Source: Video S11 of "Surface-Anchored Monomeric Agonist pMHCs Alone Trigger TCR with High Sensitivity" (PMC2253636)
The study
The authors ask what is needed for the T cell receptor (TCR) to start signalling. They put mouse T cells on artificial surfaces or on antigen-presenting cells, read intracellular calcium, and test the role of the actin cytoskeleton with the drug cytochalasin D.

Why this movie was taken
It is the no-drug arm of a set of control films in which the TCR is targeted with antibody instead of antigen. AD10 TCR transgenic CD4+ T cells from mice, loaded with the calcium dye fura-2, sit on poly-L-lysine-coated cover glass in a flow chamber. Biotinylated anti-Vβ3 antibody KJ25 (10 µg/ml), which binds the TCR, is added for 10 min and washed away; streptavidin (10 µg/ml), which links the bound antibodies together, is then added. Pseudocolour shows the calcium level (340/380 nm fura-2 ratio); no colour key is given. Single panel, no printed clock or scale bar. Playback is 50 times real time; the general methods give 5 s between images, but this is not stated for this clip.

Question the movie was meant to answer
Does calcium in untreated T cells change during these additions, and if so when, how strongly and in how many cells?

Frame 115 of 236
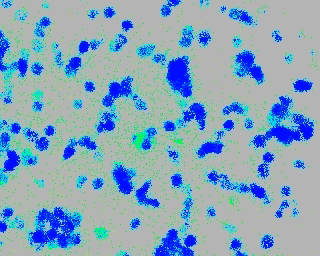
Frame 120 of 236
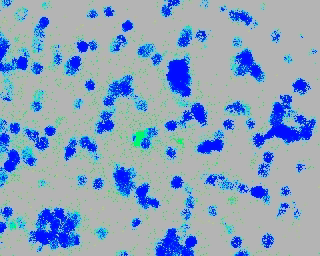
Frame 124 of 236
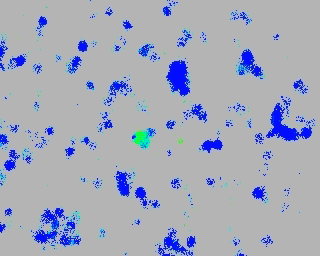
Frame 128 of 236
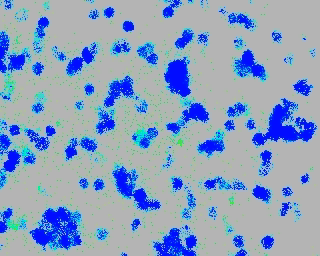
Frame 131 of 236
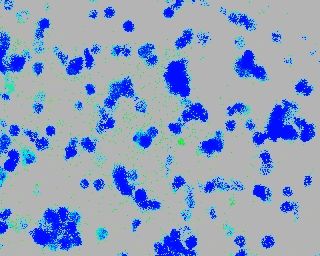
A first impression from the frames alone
Cells that fired before the collective rise seem to be the early, strong or slow-to-recover cells within it. Seen: a cell in the small central clump fires at about frames 98-128. The same clump already stands out at frame 182, is among the highest at frames 189-202, and still holds a strongly raised cell at frames 215-221. The lower-right strand cell fires at about frames 145-158, rises before most others near frame 178, and is very high at frames 182-202. The upper-right clump shows weak bouts near frames 78-82 and 149-158, then keeps one of the last strong signals at frames 209-215. Inference: sporadic firing may mark cells with a low signalling threshold (more Vβ3 TCR, more bound KJ25, more Lck), or weak early firing may prime them. Caveat: these are bright, compact sites where any change is easiest to see, and identity inside a clump is not certain.

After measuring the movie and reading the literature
Do early-flickering T cells respond sooner? Unproven
Among T cells that flickered before the final stimulus, 4 of 10 in this film were early, strong and slow to recover (1 of 14 quiet cells was), but the hardest-flickering cell responded last and weakest, so the link is only suggestive.

The claim is that T cells which flux calcium before the collective rise are the early, strong or slow-to-recover cells within it. The decisive measurements, raw fura-2 ratios and each cell's TCR or bound antibody, are not available, so any cause is untested. What can be tested is the association in pseudocolour.

The sightings are mostly real. The central cell fires at about frames 98-128 and its spot is then early, strong and persistent. The lower-right strand cell fires twice, about frames 49-76 and 140-158, and is the first bright cell to rise, but it recovers at an ordinary rate. The upper-right clump is strong and persistent but not early, and its bouts belong to different cells. Thus one of three sites shows all three features.

The strongest test case goes the other way. The cell with the highest early signal of all 97 tracks, at top left, is still blue at frame 182 and has the smallest peak of the 24 selected cells.

Counting every bright cell with a flat baseline, 4 of 10 firers show all three features, against 1 of 14 non-firers. That leans towards the claim. Yet peak exceeds the non-firer median in only 4 of 10, and adjusted tests find no difference in onset, peak or late level (p 0.92, 0.93, 0.16). Shifts of one or two frames could be missed. Looser selections gave a stronger link, partly through dim or already-raised cells.

In the cytochalasin D film (S12) cells are round and separate. Seven of 8 firers began before the non-firer median, by about 0.9 frame, at p 0.025-0.049 across colour levels. They were not clearly stronger or longer. I had suspected the blue floor of the colour scale, but firers and non-firers have similar baselines and the lead persists at high colour levels, so that explanation is weakened. However, subtracting the timing of neighbouring cells leaves p 0.12-0.29, so local arrival of streptavidin or chance remains possible. S13 cannot decide: none of 29 cells has a flat baseline.

The paper reports weak flux in a few cells and strong flux in most, but the passages and figures examined do not link them. Variable onset and amplitude in T cells is known.

I conclude that the examples are partly right and the general rule is not established. A small lead in onset among some early firers is possible, at about one in four. Sensitivity and priming cannot be told apart here.

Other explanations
1. More sensitive cells fire early and start sooner (about 30%, onset only). For, in S12: 7 of 8 firers start before the median of 107 non-firers (index 60), by about 0.9 frame; p 0.025-0.049 at all five colour levels, and no single cell drives it. Three-feature cells: 4 of 8 v 20 of 107. Against: after subtracting neighbours' timing p is 0.12-0.29; with the stricter firing cut-off p 0.07; peak p 0.37, late p 0.56. Cause unmeasured.
2. Priming by the early transient (about 5%): same evidence, not separable from 1; the hardest firer contradicts a simple form.
3. Display floor or resting-calcium bias. I first favoured this; the new test weakens it. S12 firers and non-firers have similar baseline index (3.9 v 3.4), the lead does not shrink at high colour levels, and it remains in the lower-baseline half (4 firers, -1.0 frame, p 0.0007). For it: S12 non-firers show a graded relation (rho -0.20, p 0.04), though main-film non-firers go the other way (+0.61, p 0.02, n 14). Ratios below blue remain invisible.
4. Local streptavidin arrival or neighbour effects: supported by the loss of the S12 effect after neighbour correction; main-film onset also varies with x (rho -0.34), S12 with neither x nor y.
5. Refractory, depleted or damaged hard firer: n=1, inference.
6. Identity swaps in clumps: plausible in the main film, less so in S12.

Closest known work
Nearest: PMC3893272 (opened, passages): single Jurkat calcium traces on anti-CD3 or anti-CD59 differ in amplitude, onset and pattern; CD3 level varied but did not affect the anti-CD3 triggering threshold. Same: cell-to-cell variation in onset and amplitude. Differs: does not pair a cell's earlier firing with a later crosslinking response; that pairing is what would be new, and it is not established here. PMC6288997 (opened, passages): basal calcium fluctuations in naive CD4 cells, raised by TCR/CD28 ligands; population measures. PMC5451127 (opened, passages): CD5-high cells have higher peak calcium; strain comparison. PMC9942117 (opened, passages): memory of separated calcium signals read as NFAT and cytokine over hours. PMC3084237 (abstract only): activation memory over hours. PMC2253636 (source): both phases reported, not linked.

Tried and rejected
Fixed-threshold onset in all tracks: inflated by dim and pre-raised cells. S13: fixed-threshold onset rho -0.63, p 0.0003 is inflated because raised cells start above threshold; baseline-relative onset gave +40 partial -0.06 (p 0.77) and half-rise partial -0.35 (p 0.06), so a link is neither shown nor excluded. Brightness-matched draws: main-film late level p<0.001 but the null drew 10 of 14 and was too narrow; label permutation gave p 0.16. The same draws gave S12 onset p<=0.055. First-submission verdict 'artefact' through baseline clipping: withdrawn after a check. Multiple tests were run without correction. Many main-film cells were not trackable. A check failed; a check stopped after its all-cell S13 rows.

